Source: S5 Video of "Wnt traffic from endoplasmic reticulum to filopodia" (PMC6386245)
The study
The authors use the RUSH system to follow newly made Wnt proteins inside living cells. A streptavidin-KDEL hook in the endoplasmic reticulum (ER) holds the tagged Wnt through its streptavidin-binding peptide; added biotin frees it from the hook. They test what the enzyme PORCN and the Wnt-binding membrane protein WLS do in Wnt trafficking.

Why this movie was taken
It is an add-back test in RKO cells (a human cell line) whose WLS gene was knocked out with CRISPR-Cas9. Red is mCherry-tagged WNT3A (RUSH-mCherry-WNT3A). Left panel: knockout cells without WLS; right panel: knockout cells with WLS put back. Biotin (100 µM) was added 18 h after transfection. Live imaging, spinning disk confocal, 60x objective, 37 °C. Each panel has a printed clock, 00:00 to 60:00, read as minutes:seconds; zero is presumably biotin addition. The knockout clone, frame interval and scale are not stated.

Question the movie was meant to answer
After biotin, does the distribution of WNT3A in the cell change over time, and does it differ with and without WLS?

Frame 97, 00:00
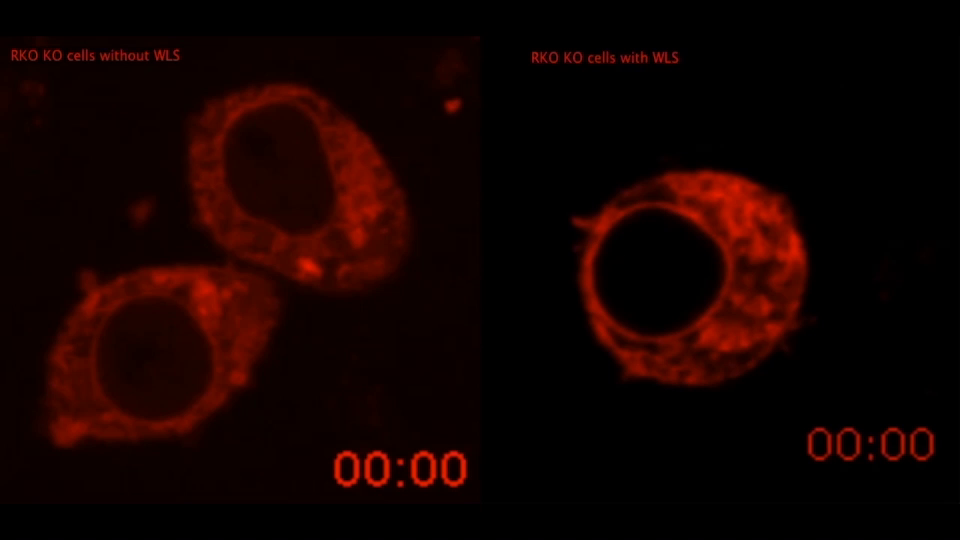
The cells are holding newly made WNT3A in the ER, so both panels start from much the same place. In all three cells, mCherry-WNT3A outlines the nuclear envelope, which is continuous with the ER, and fills a mesh of ER through the cytoplasm, while the nucleus is largely empty of it. This fits the streptavidin-KDEL hook doing its job. In the rescued cell the ER is packed densely on one side of the nucleus, with darker gaps that are probably other organelles excluding the protein. The knockout cells also contain a few brighter clumps, perhaps dense ER, aggregates or some leaked protein. No compact Golgi-like cluster stands out in the rescued cell.

From other work, PORCN attaches a fatty acid to Wnt in the ER, and WLS, a multi-pass membrane protein, shelters that lipid and escorts Wnt through the Golgi to the cell surface. Biotin outcompetes the binding peptide for streptavidin and so frees WNT3A almost synchronously. What happens next tests whether release from the hook is enough for export, or whether WLS is also needed. If it is, WNT3A should leave the ER only in the rescued cell. Brightness cannot be compared between panels, since expression and display settings may differ.

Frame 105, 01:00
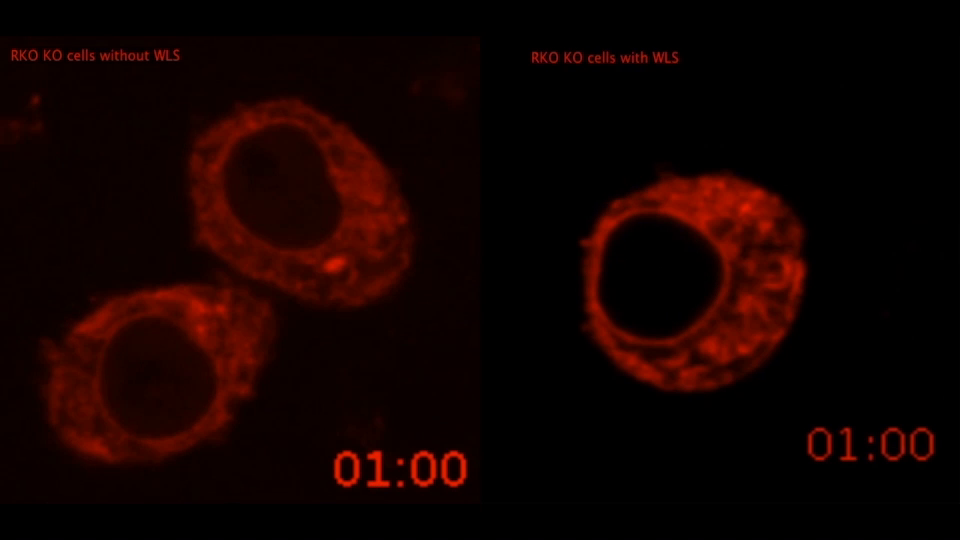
WNT3A is still in the ER in all three cells one minute in, with or without WLS. It still lines the nuclear envelope and fills the cytoplasmic mesh, and no new Golgi-like cluster or surface rim has formed. This is expected so early: biotin must enter the cell and displace the peptide, then cargo must be gathered at ER exit sites, and in other RUSH experiments Golgi arrival usually takes several minutes or more. The shared pattern therefore says nothing yet about whether WLS is needed.

What does change is the ER itself. In the rescued cell, the strands and dark gaps beside the nucleus rearrange within a minute, probably through normal ER remodelling plus a slight focus change. The knockout cells shift together, which suggests stage drift rather than migration. The bright clump in the upper knockout cell persists, and since it was there at time zero, it cannot be taken as a sign of biotin-triggered export.

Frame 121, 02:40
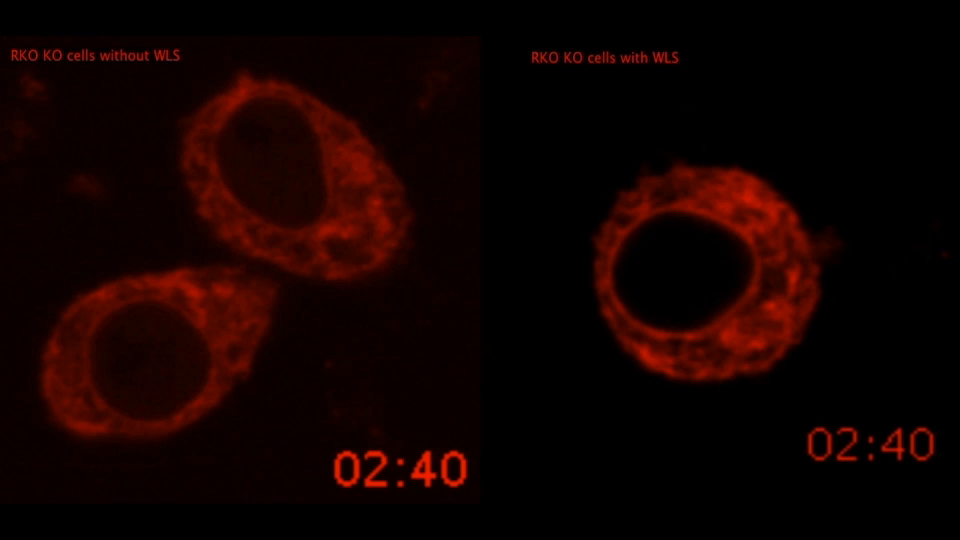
WNT3A remains in the ER with or without WLS at 2 min 40 s. The nuclear envelope and cytoplasmic mesh stay labelled in all three cells, with no lasting Golgi-like cluster or clear surface rim. Some WNT3A may already be off the hook, since unhooking alone would not change its location; what is missing is visible export. This delay is still too short to implicate WLS.

The rescued cell keeps reshaping its ER: strands in the thick cytoplasm beside the nucleus bend, merge and vanish within tens of seconds, and the nucleus goes from round to more oval. ER remodelling probably contributes, but a rounded cell rolling or shifting through the focal plane could do much of this. Its faint edge projections come and go, so they do not show WNT3A reaching the surface.

In the upper knockout cell, the bright clump shifts gradually closer to the nucleus, dims at 01:40, is bright again at 02:00 and fades by 02:20. Because it was there before biotin could act, it is probably a mobile aggregate or a piece of dense ER drifting through the focal plane, not freed cargo. The lower cell also keeps its brighter clump beside the nucleus.

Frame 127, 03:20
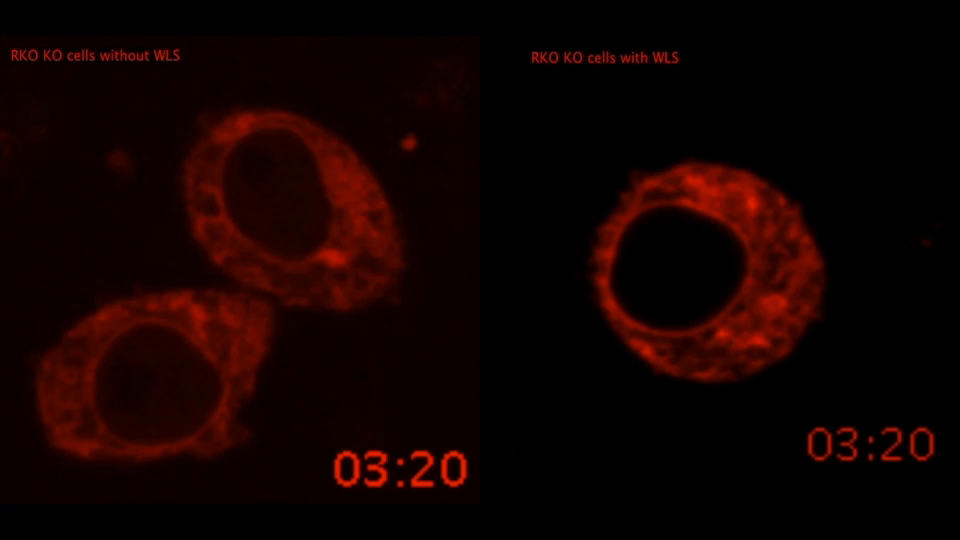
WNT3A is still mainly in the ER at 3 min 20 s, with or without WLS: the nuclear envelope and mesh stay labelled in all three cells, and no clear surface rim has formed.

In the upper knockout cell, the ER now forms open loops around dark spaces on the thin side of the nucleus, probably organelles or vacuoles that exclude WNT3A. A compact bright patch also stands out against the nucleus by 03:20. It was not distinct 20 s earlier, but a clump had drifted toward the same part of the nucleus by 02:00, so this is probably that clump coming back into focus; early juxtanuclear cargo is less likely. Export without WLS would need the patch to persist and grow while the ER dims. The lower cell's clump beside its nucleus has been there since time zero and has not grown.

In the rescued cell, small brighter patches come and go within the thick cytoplasm without gathering into one Golgi-like cluster, so ER remodelling or cell rolling remains the simpler explanation.

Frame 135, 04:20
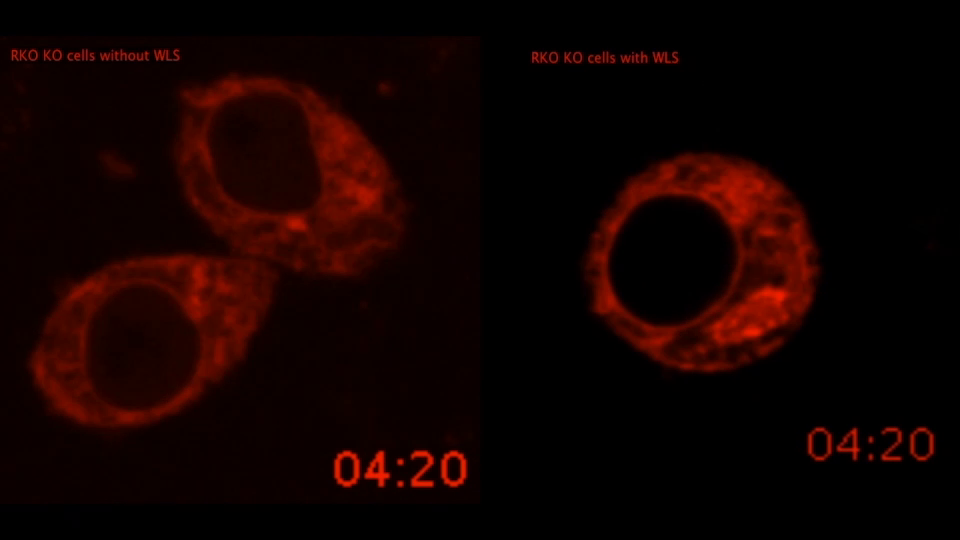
WNT3A in the rescued cell may be starting to gather beside the nucleus, though most of it is still in the ER. The small patches in the thick cytoplasm draw together over the minute, and by 04:20 they form one elongated, finely textured cluster, brighter than the mesh around it. This could be the first freed cargo collecting near the Golgi. It could also be stacked ER brought into focus as the cell rolls, because the nuclear envelope and mesh stay labelled and a broad, somewhat bright area remains elsewhere in the same cytoplasm. Without a Golgi marker, persistence and continuing ER loss are the tests. The patches I put down to remodelling at 03:20 may have been its beginnings.

The knockout cells keep WNT3A in the ER. The patch against the upper cell's nucleus stays through 03:40, is missing at 04:00 and returns smaller at 04:20, so it is probably passing through the focal plane rather than accumulating cargo. A difference due to WLS is possible but not yet established.

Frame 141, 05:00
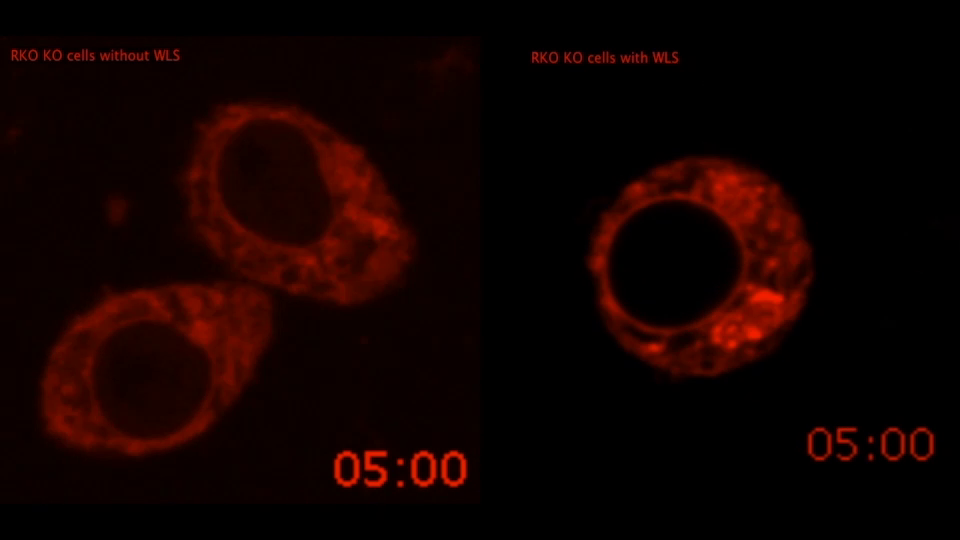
WNT3A in the rescued cell is probably starting to leave the ER for the Golgi region. The cluster beside the nucleus passes the first test, persistence: it is present at 04:40 and 05:00 in the same place, and it resolves from a fine texture into brighter, curled and ring-like profiles. Cargo filling Golgi membranes, or the carriers gathering next to them, could look like this. The second test, ER loss, is not met, since the nuclear envelope and mesh remain clearly labelled, so only a small share can have moved. A second, weaker patch on the other side of the same cytoplasm could be another part of the Golgi or simply dense ER, and the changing focal plane still limits certainty.

The knockout cells keep WNT3A in the ER. The patch against the upper cell's nucleus shrinks and is barely distinct by 05:00, which argues against it being accumulating cargo. The contrast now leans toward WLS helping export, but slower exit without WLS remains possible.

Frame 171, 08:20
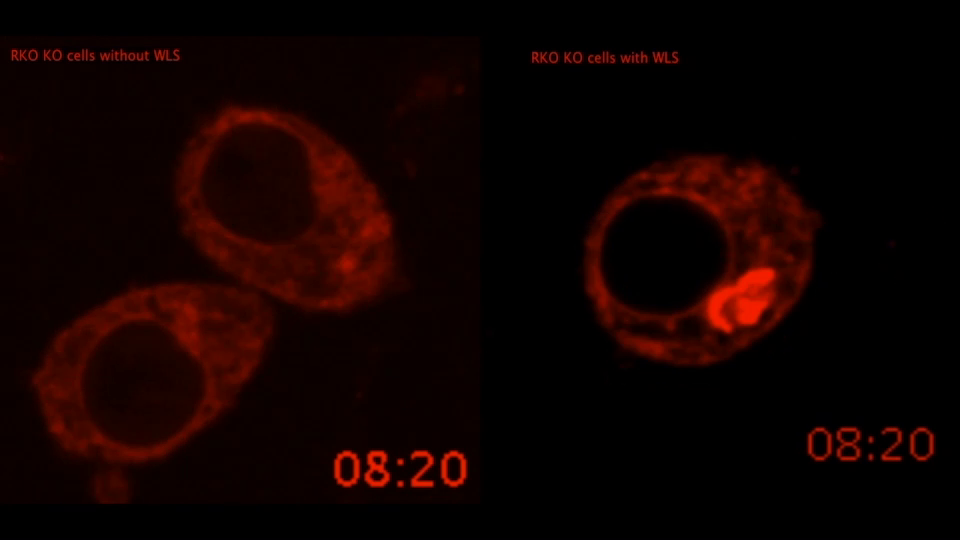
WNT3A in the rescued cell is now moving from the ER into what is very probably the Golgi. The curled profiles beside the nucleus thicken and join into a ribbon-like cluster by 06:40 to 07:00, then fill in to become by far the brightest structure in the cell. Its folded shape, juxtanuclear position and steady growth fit cargo filling Golgi stacks much better than ER rolling into focus. The nuclear envelope and mesh stay labelled, so export is incomplete. They dim by roughly a fifth from their starting level, little more than the knockout ER does, so bleaching could account for most of that so far; it cannot brighten the cluster. The second patch, which I thought might be Golgi, fades by 06:40, so it was more likely dense ER. No clear surface rim has formed.

The knockout cells still hold WNT3A in the ER. Bright spots in the upper cell, as at 05:40 and 07:00, come and go without growing. The lower cell's clump beside its nucleus is clear to about 06:20 and then less distinct; it was already there before biotin, so it is not a new Golgi store. Release from the hook therefore seems insufficient for prompt export without WLS, though slower exit remains possible.

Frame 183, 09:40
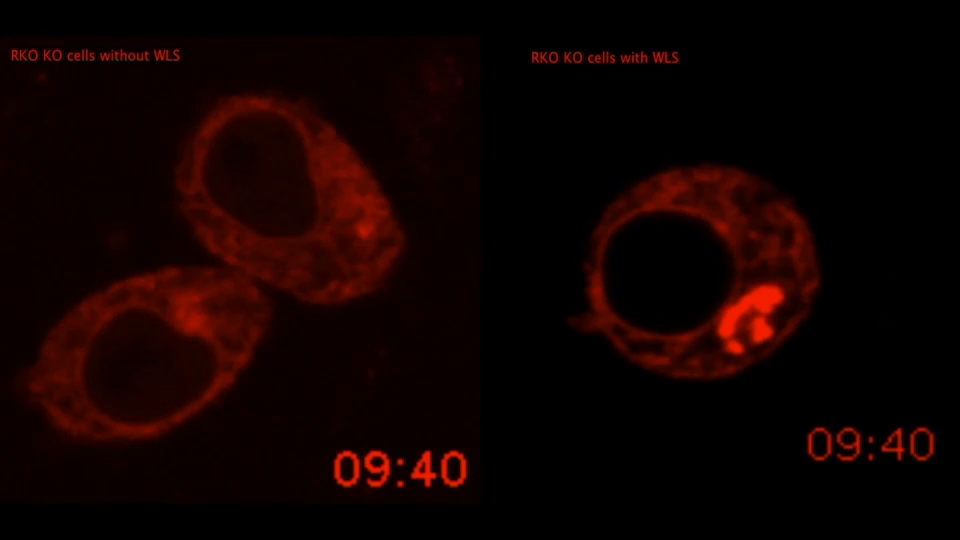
WNT3A in the rescued cell is being held in a settled Golgi-like structure, with delivery from the ER probably continuing. The cluster stays beside the nucleus throughout, and its curled body opens into a thick curved ribbon with separate lobes by 09:40. The lobes are probably parts of one folded Golgi ribbon cut by a shifting optical plane, rather than Golgi breakup. The cluster is near display saturation, so further filling would be hard to see. The nuclear envelope and mesh remain labelled, and the few small spots near the periphery do not last long enough to be called carriers. No surface rim has formed, and the brief edge projection at 09:40 is not evidence of secretion.

The knockout cells still hold most WNT3A in the ER. In the lower cell, the clump beside the nucleus becomes distinct again as the nucleus indents around it, and a spot persists in the upper cell. The lower clump stands out from its ER no more than it did at time zero, so it looks like dense ER or an aggregate pressing on the nucleus rather than cargo newly reaching a Golgi. Slow, limited export without WLS is still not excluded.

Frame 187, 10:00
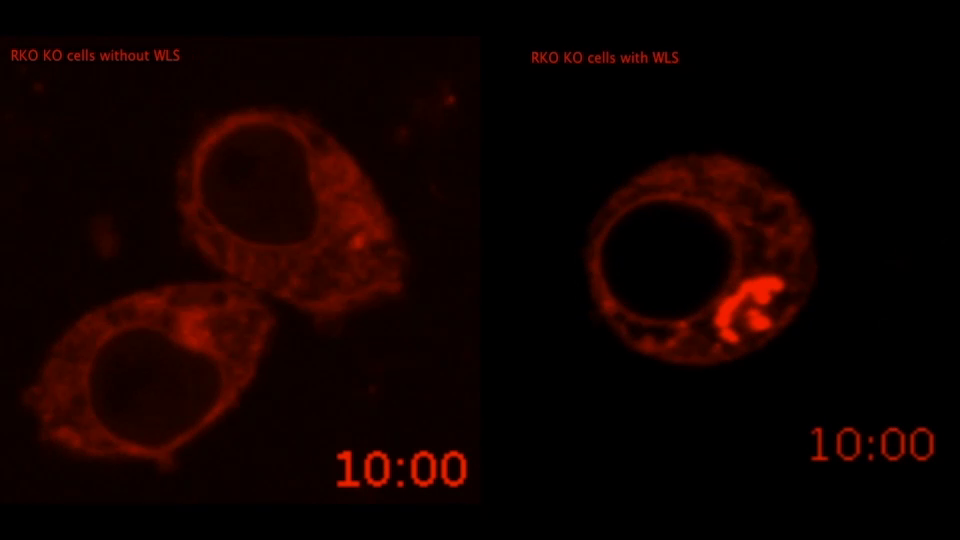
The rescued cell keeps WNT3A concentrated in its juxtanuclear, Golgi-like structure, with little net change in 20 s. The small lobe that looked detached at 09:40 now nearly joins the end of the curved ribbon, while the inner lobe stays beside it. This supports the reading of one folded Golgi ribbon cut at slightly different levels, and argues against breakup or budding of large carriers. The nuclear envelope and mesh remain labelled, so the ER still holds cargo. A few beads in the ER strands on the thin side of the nucleus could be ER junctions or exit sites, but one time point cannot tell. The edge projection is gone, and no surface rim has formed.

The knockout cells still hold most WNT3A in the ER. The lower cell's patch beside the nuclear indentation and the upper cell's spot both persist through a shared drift, so they are real structures, but neither clearly grows or takes on a ribbon shape. Dense ER or aggregates remain likelier than Golgi delivery.

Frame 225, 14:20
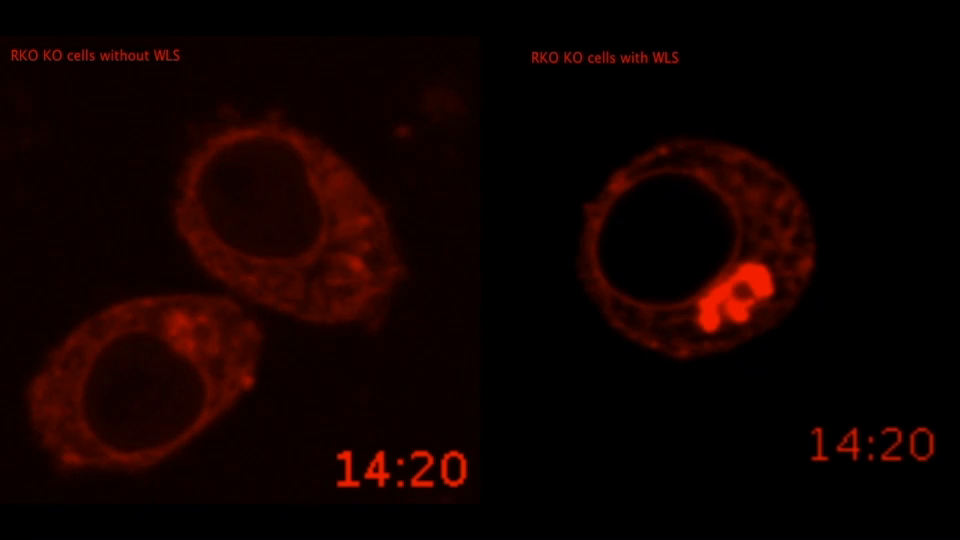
The rescued cell is probably still delivering WNT3A from the ER into its Golgi-like structure. The cluster thickens from a slim curved ribbon into broad, joined lobes by 13:00 to 13:40, while the ER mesh around it looks thinner and dimmer by 14:20. Cargo transfer explains both changes together, although focus and bleaching could add to the dimming. The central gap at 14:20 is probably a space within the folded ribbon. The nuclear envelope remains labelled, so ER exit is incomplete. Small peripheral spots, clearest at 13:40, could be carriers or ER junctions, but cannot be tracked, and no continuous surface rim has formed.

The knockout cells still keep WNT3A mostly in the ER. The lower cell's patch persists after the nuclear indentation rounds out and becomes more granular and looped. Its contrast against the surrounding ER is about what it was at time zero, which favours dense ER or an aggregate over WNT3A entering a Golgi after biotin; the loops alone cannot decide. The upper cell's streaks are too variable to decide. Faint spikes on its edge do not establish surface delivery.

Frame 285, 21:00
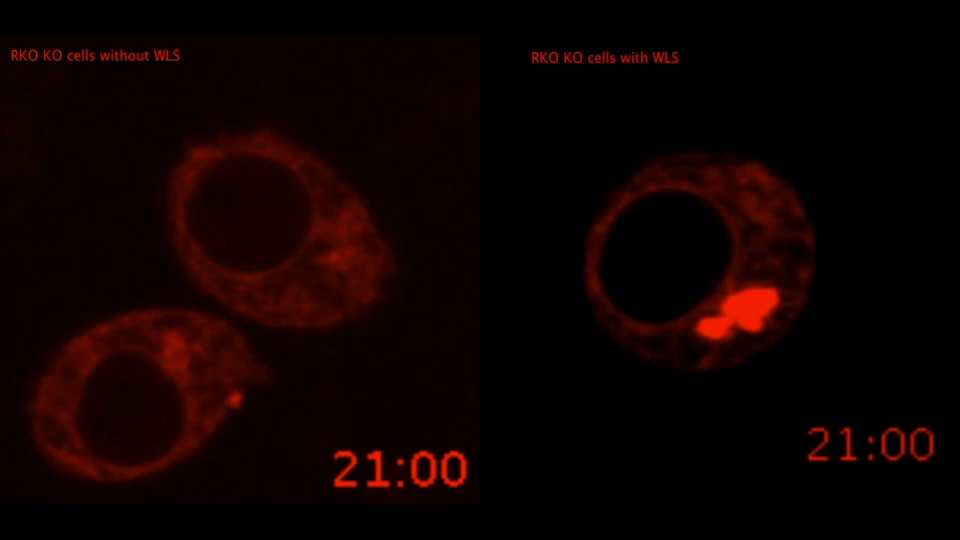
The rescued cell now holds WNT3A in an established Golgi-like store, with transfer from the ER slowing or being balanced by exit. The cluster stays beside the nucleus but no longer clearly expands. Its central gap becomes a slit and is closed by 21:00, leaving a compact body joined to a smaller lobe, as a folded ribbon would look when it shifts through the optical plane. Near-saturation could still hide further filling. The ER and nuclear envelope remain labelled, so a pool stays behind. A bright spot appears near the cluster at 16:20, is still there at 16:40, 17:00 and 17:20, and is gone by 17:40. It is the first spot here that lasts, so it could be an early post-Golgi carrier, but it stays close to the store without a clear outward run, as a paused carrier, an endosome or an outlying piece of Golgi would. No surface rim forms.

The knockout cells still keep most WNT3A in the ER. The upper cell's two bright spots last from about 17:40 to 20:20, then blur away. The lower cell's patch persists without growing, which weakens the case for continuing Golgi entry. That cell's persistent edge spot is probably an aggregate or endolysosome; one spot cannot show secretion without WLS.

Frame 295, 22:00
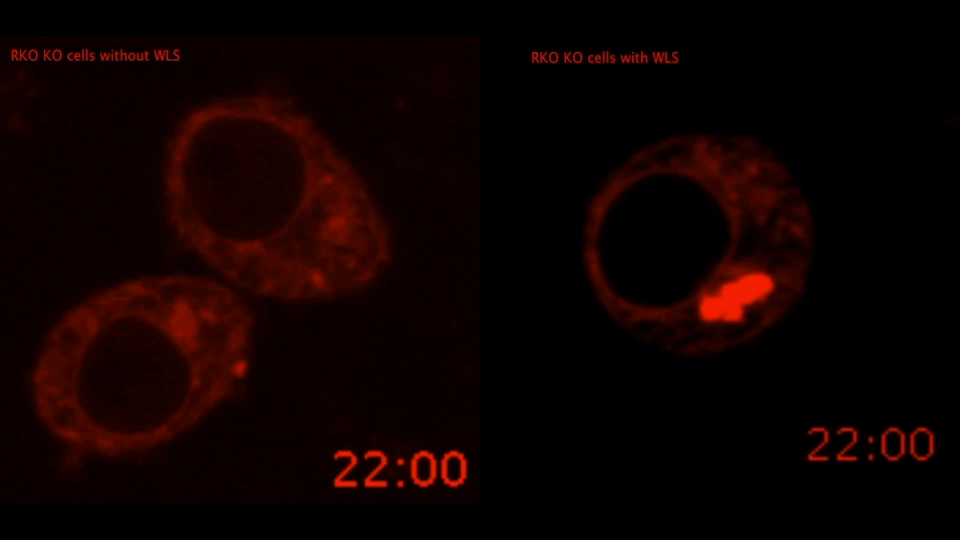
The rescued cell keeps its WNT3A store in the Golgi-like cluster, with no clear net gain or loss this minute. The cluster resolves into three touching lobes at 21:20, rejoins by 21:40 and is a compact, elongated body at 22:00, always beside the nucleus. Lobes that part and merge this quickly fit one folded ribbon shifting through the optical plane, rather than Golgi breakup. Small spots next to it at 21:20 could be carriers or ribbon edges, but they do not travel outward. The nuclear envelope and ER mesh stay labelled, and no surface rim forms.

The knockout cells still hold WNT3A mainly in the ER. Bright spots are again visible in the upper cell by 22:00, so the earlier blurring was probably a focus change, not dispersal. The lower cell's patch turns streaky, then compact again, without lasting growth. These are probably stable structures, perhaps aggregates or a small Golgi pool, but nothing here resembles the rescued cell's accumulation. The lower cell's edge spot stays put, which does not suggest secretion.

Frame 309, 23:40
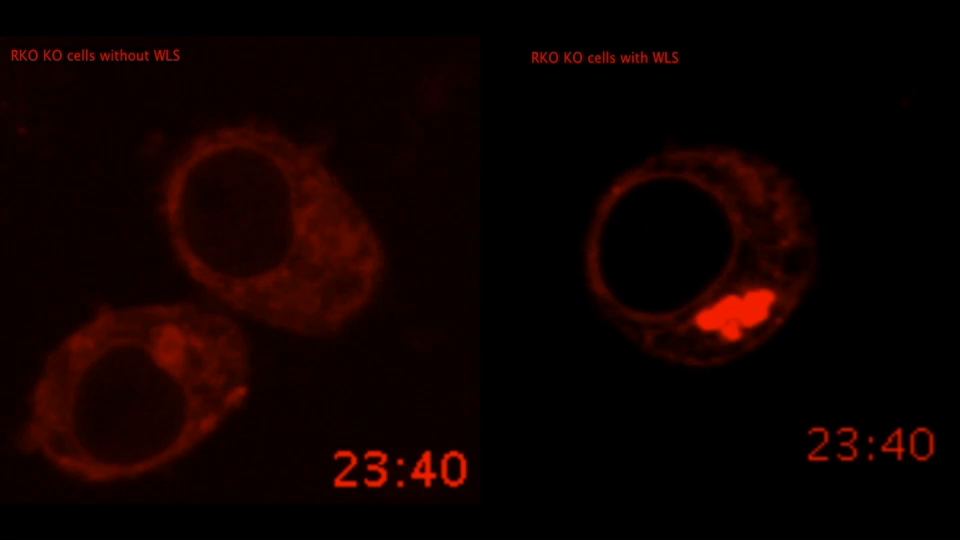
The rescued cell may now be sending small WNT3A carriers out of its Golgi-like store, although the store itself shows no clear net change. A distinct spot lies in the cytoplasm between the cluster and the cell edge at 22:40, and another sits just inside the edge beside the cluster at 23:20, with only a faint one near there at 23:40. Post-Golgi carriers are a good candidate, since such dots are sharper than the ER mesh, but successive spots cannot be linked into one path, and endosomes or ER junctions remain possible. The cluster parts into three lobes by 22:40 and is largely rejoined by 23:20, again fitting a folded ribbon shifting through the optical plane. The ER and nuclear envelope stay labelled, and no surface rim forms.

The knockout cells still hold WNT3A mainly in the ER. The upper cell's spots blur away again by 23:40, while the lower cell's patch persists without filling like the rescued Golgi. That cell's edge spot becomes a short streak, which does not establish secretion.

